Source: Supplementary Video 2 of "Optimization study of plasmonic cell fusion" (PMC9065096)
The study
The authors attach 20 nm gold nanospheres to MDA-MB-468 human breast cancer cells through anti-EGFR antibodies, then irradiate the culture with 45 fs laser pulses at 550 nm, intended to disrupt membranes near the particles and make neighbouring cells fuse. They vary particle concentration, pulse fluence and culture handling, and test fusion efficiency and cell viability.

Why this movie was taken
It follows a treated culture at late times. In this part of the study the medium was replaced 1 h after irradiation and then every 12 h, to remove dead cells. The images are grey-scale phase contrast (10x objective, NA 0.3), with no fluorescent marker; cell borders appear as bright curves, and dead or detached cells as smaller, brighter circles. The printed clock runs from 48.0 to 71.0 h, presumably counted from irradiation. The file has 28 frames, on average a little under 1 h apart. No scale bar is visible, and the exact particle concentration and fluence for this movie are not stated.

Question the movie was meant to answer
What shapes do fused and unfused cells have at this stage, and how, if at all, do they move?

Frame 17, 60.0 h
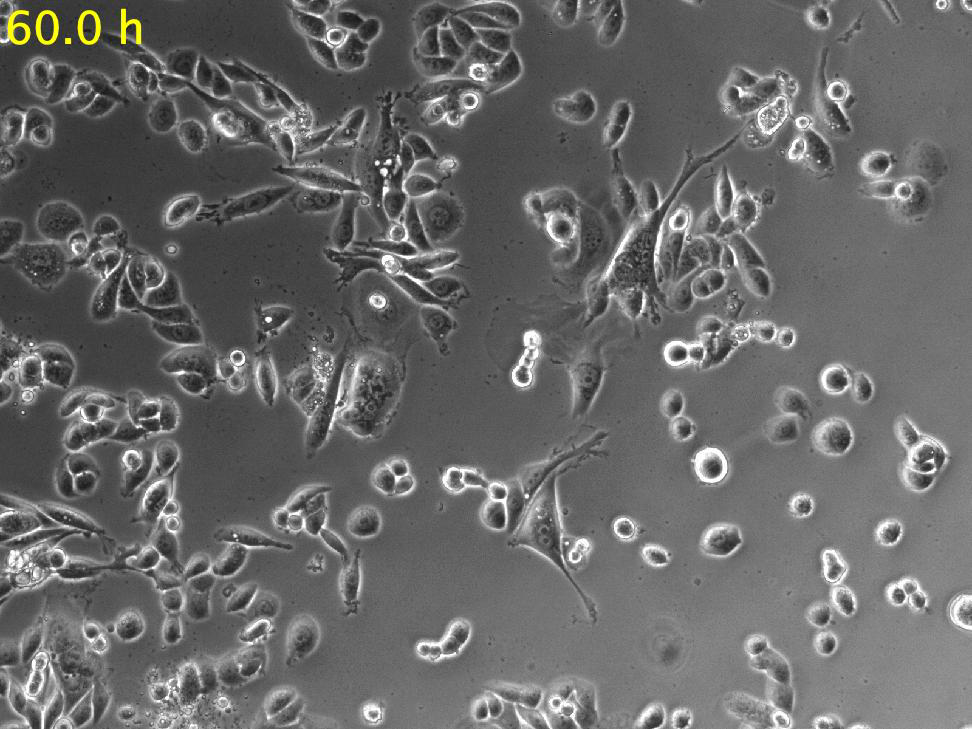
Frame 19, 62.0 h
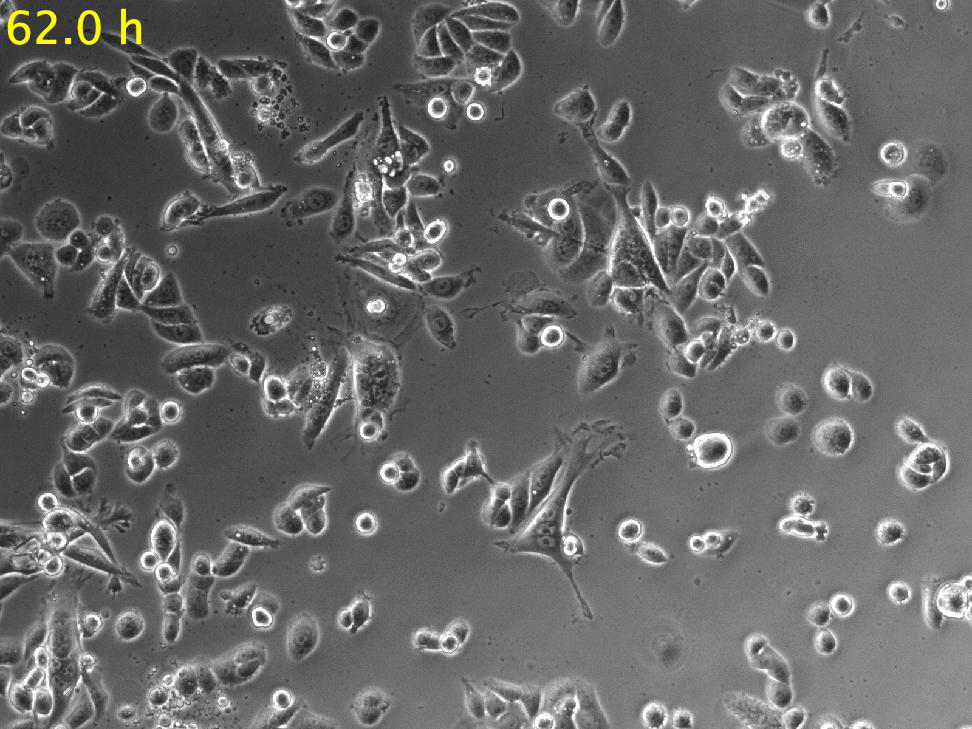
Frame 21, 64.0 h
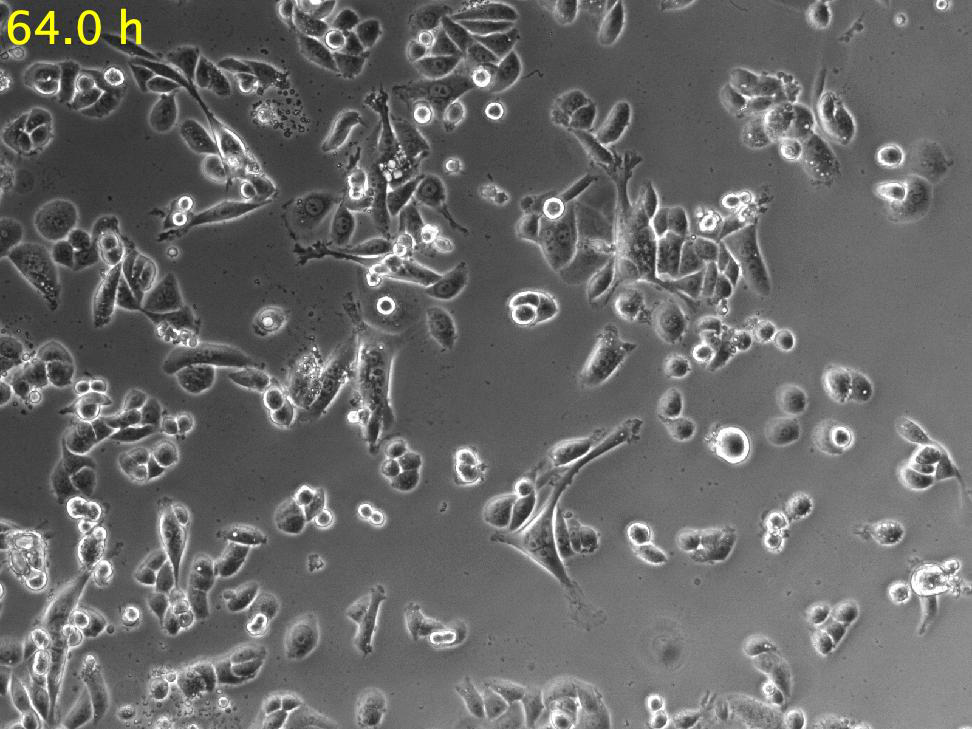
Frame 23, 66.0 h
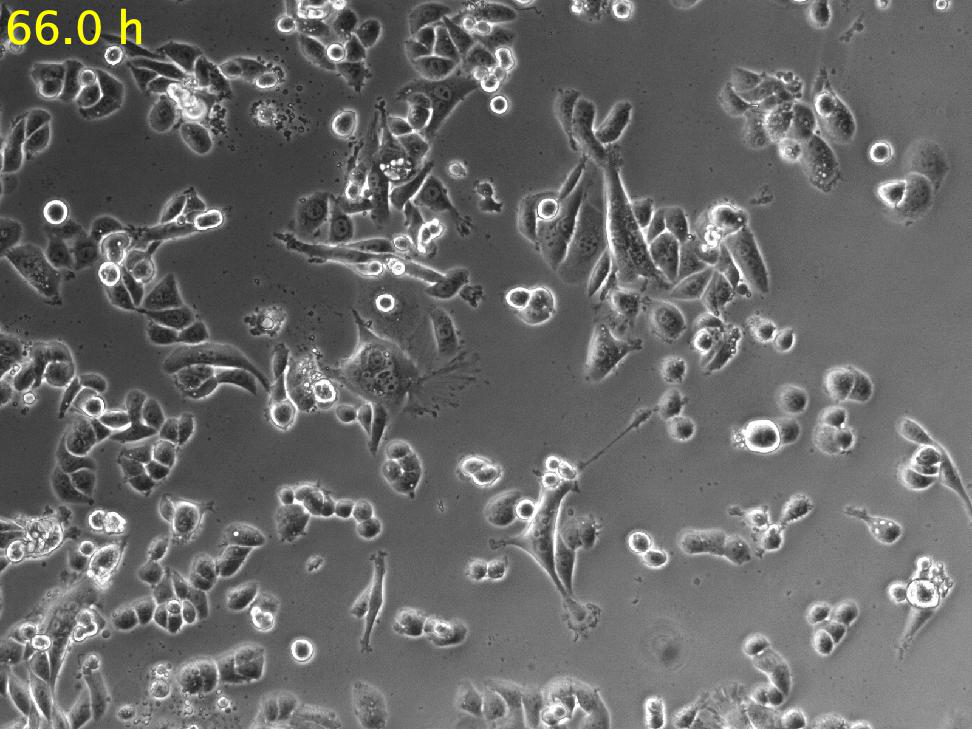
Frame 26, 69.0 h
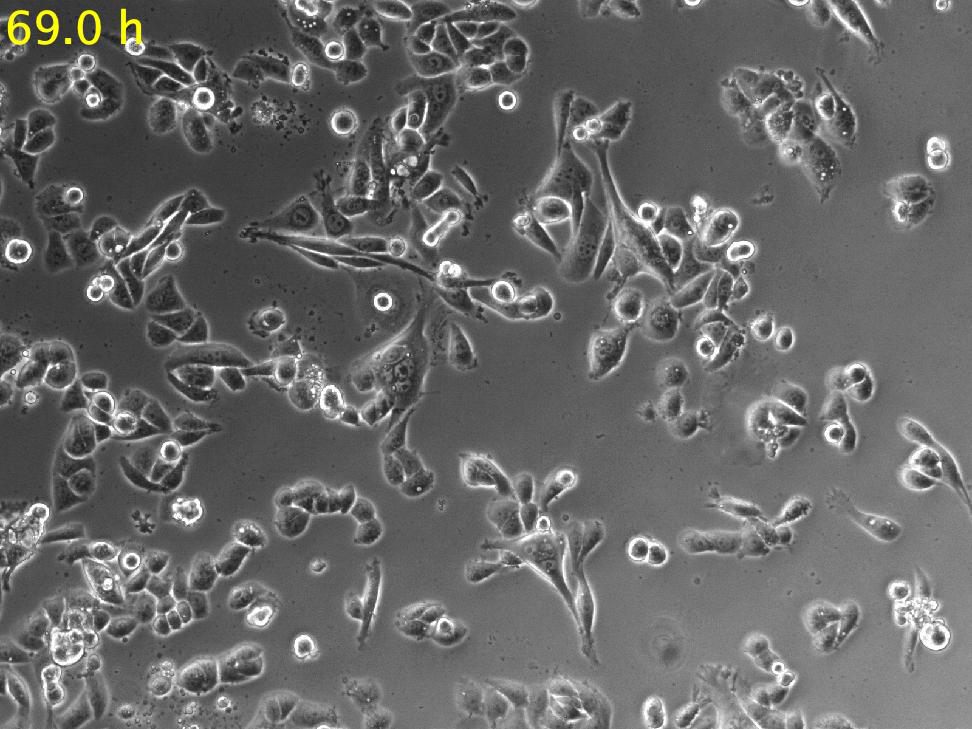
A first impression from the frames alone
An immobile disc cell rounds up, stays round, stalls as a dumbbell for hours, then turns granular. Seen: this cell lies flat and nearly circular with a central granular body from 48.0 to 60.0 h. A bright ring takes its place at 61.0 h, becomes a dumbbell by 65.0 h, turns in place without clear separation or flattening to 70.0 h, and is granular at 71.0 h. Earlier notes record only the rounding. Known: small neighbours here go from round to flattened daughters in about two hours. Inference: this may be a second case of prolonged mitosis, with about four rounded hours and then failed or stalled abscission, in a cell smaller than the giants. If so, slow, lethal division may not be limited to the largest cells. The disc could be a small fusion product or a tetraploid cell.

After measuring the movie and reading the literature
A flat cell rounds up, then apparently degenerates
One flat, single-nucleus cancer cell (1 of 1 followed) rounded up within an hour as dividing cells do, but from the fourth hour its bright body kept changing shape instead of settling as daughter cells, which fits a failed division or ordinary cell death better than a division paused at its last step.

First, the limits. This is one cell in one movie, with no marker for chromatin, midbody or death and no unirradiated culture of the same age. Whether it entered mitosis, failed at the final cut, or suffered from the laser cannot be tested here.

What can be seen begins as described. A flat disc with one visible nucleus stays put from 48 to 60 h. At 61 h it is gone and a bright ring with a small lobe lies inside its footprint. The field hardly moves. The ring lasts through 61, 62 and 63 h, and one bright body can be followed at the site afterwards, with no sign of a newcomer.

The later description does not hold well. The body is a broken lump with a pale oval at 64 h, then a bent peanut, a three-lobed body, an ellipse with a fragment, a peanut, a rod, a pear, and finally a ring with lumps. Four usable outlines show no lasting neck. Texture does not rise at 71 h.

Two other isolated flat cells in the same movie make the fairest comparison. Both became rings of similar size and both ended as flat cells, one about two hours after the ring appeared and one about five. Both seem to have made three compartments rather than two. So 2 of 3 compared cells completed division, and the target did not visibly do so. Its ring stage was one or two hourly frames longer than theirs, too little to call prolonged.

Some evidence cuts against a plain failed division. The lobe in the first ring frame would also fit direct apoptosis. A dark flat body appears beneath at 67-68 h and might be a living daughter, although from 69 h it looks continuous with a neighbour. In the paper's image of the same field at 72 h, the object, matched by eye, still holds calcein and has an orange core. It had not lysed, and similar red tints in other cells leave the core undecided.

I infer a rounding for division followed by failure and degeneration, at about 45%; direct death and a partly successful division remain serious rivals. Stalled abscission is the weakest fit. Bright rods and pairs lasting hours are common in the other movie, and some rings in this one last six hours or more.

The paper does not discuss division, and its Figs 1, 3 and 5 do not show this event. Death during mitosis and prolonged cytokinesis are known. Only the setting is new, and the case is ordinary.

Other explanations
1. Direct apoptotic-type death without mitosis, about 25%. For: lobe in the first ring frame; breakup; similar bright bodies elsewhere. Against: smooth ring for 3 frames, same size as 2 rings that did divide.
2. Division with one flat surviving daughter and the remaining bright part dying on top, about 20%. For: separate dark body in frames 24-25; both comparison cells (2 of 2) appear to make three flat compartments, so uneven or multiple division is plausible here. Against: continuous with the neighbouring strip cell in frames 26-28.
3. Stalled abscission, as first proposed, about 5%. For: peanut or rod shapes in frames 22 and 25-27. Against: three lobes in 23, a single ellipse in 24, no lasting neck in the 4 usable profiles.
4. Replacement by another bright cell, about 4%. For: hourly gaps and the break at frame 21. Against: one body at the site in each frame, no arrival.
5. Imaging artefact, under 1%: drift is small.

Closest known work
Nearest: PMC3006339 (passages opened): phase-contrast single-cell timing of cancer cells that round up and then die in mitosis or slip out. Same: rounded cell, variable fate. Differs: anti-mitotic drugs or Cdc20 loss, arrests of many hours, many cells.
PMC4891019 (passages opened): cytokinesis regression; one RPE-1 cell spent 7 h in cytokinesis and re-fused. Same: a prolonged late division is known. Differs: fibre treatment, midbody seen, cell lived.
PMC10764939 (passages opened): apoptosis in the unperturbed cycle rises when BCL-XL or BCL2 is lost; timing of death in drug-arrested mitosis. Differs: genetic or drug perturbation, HeLa/RPE1.
PMC6127888 (abstract opening only): mitotic cell death in breast cancer cells.
PMC9065096, source (opened): loss of fused cells, nothing on division.
Left as new: only the setting, one mononuclear cell at 61-71 h after plasmonic irradiation.

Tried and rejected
Drift or splice: rejected. Multinucleate disc: only one nucleus is visible; ploidy cannot be judged. Unusually long rounding: not supported; 3 ring frames against 1 and 2 in the two dividing comparison cells, at hourly sampling. Granular onset at 71 h: texture does not rise. Automatic disc area: failed in 5 of 6 frames, discarded. Outlines in frames 21 and 24-26: incomplete, not used for necks. Automatic tracks: 133, mostly fragments, no fate rate. Strips of 19 ring starts mix dividing, floating, attached and giant cells; some rings last 6 h or more, so a long-lived bright body alone is not unusual. Dark-patch mean at a fixed box was noisy, values -6 to 74, and was replaced by segmentation. 'About two hours for neighbours' holds for 1 of 2 comparison cells; the other took about 5 h.

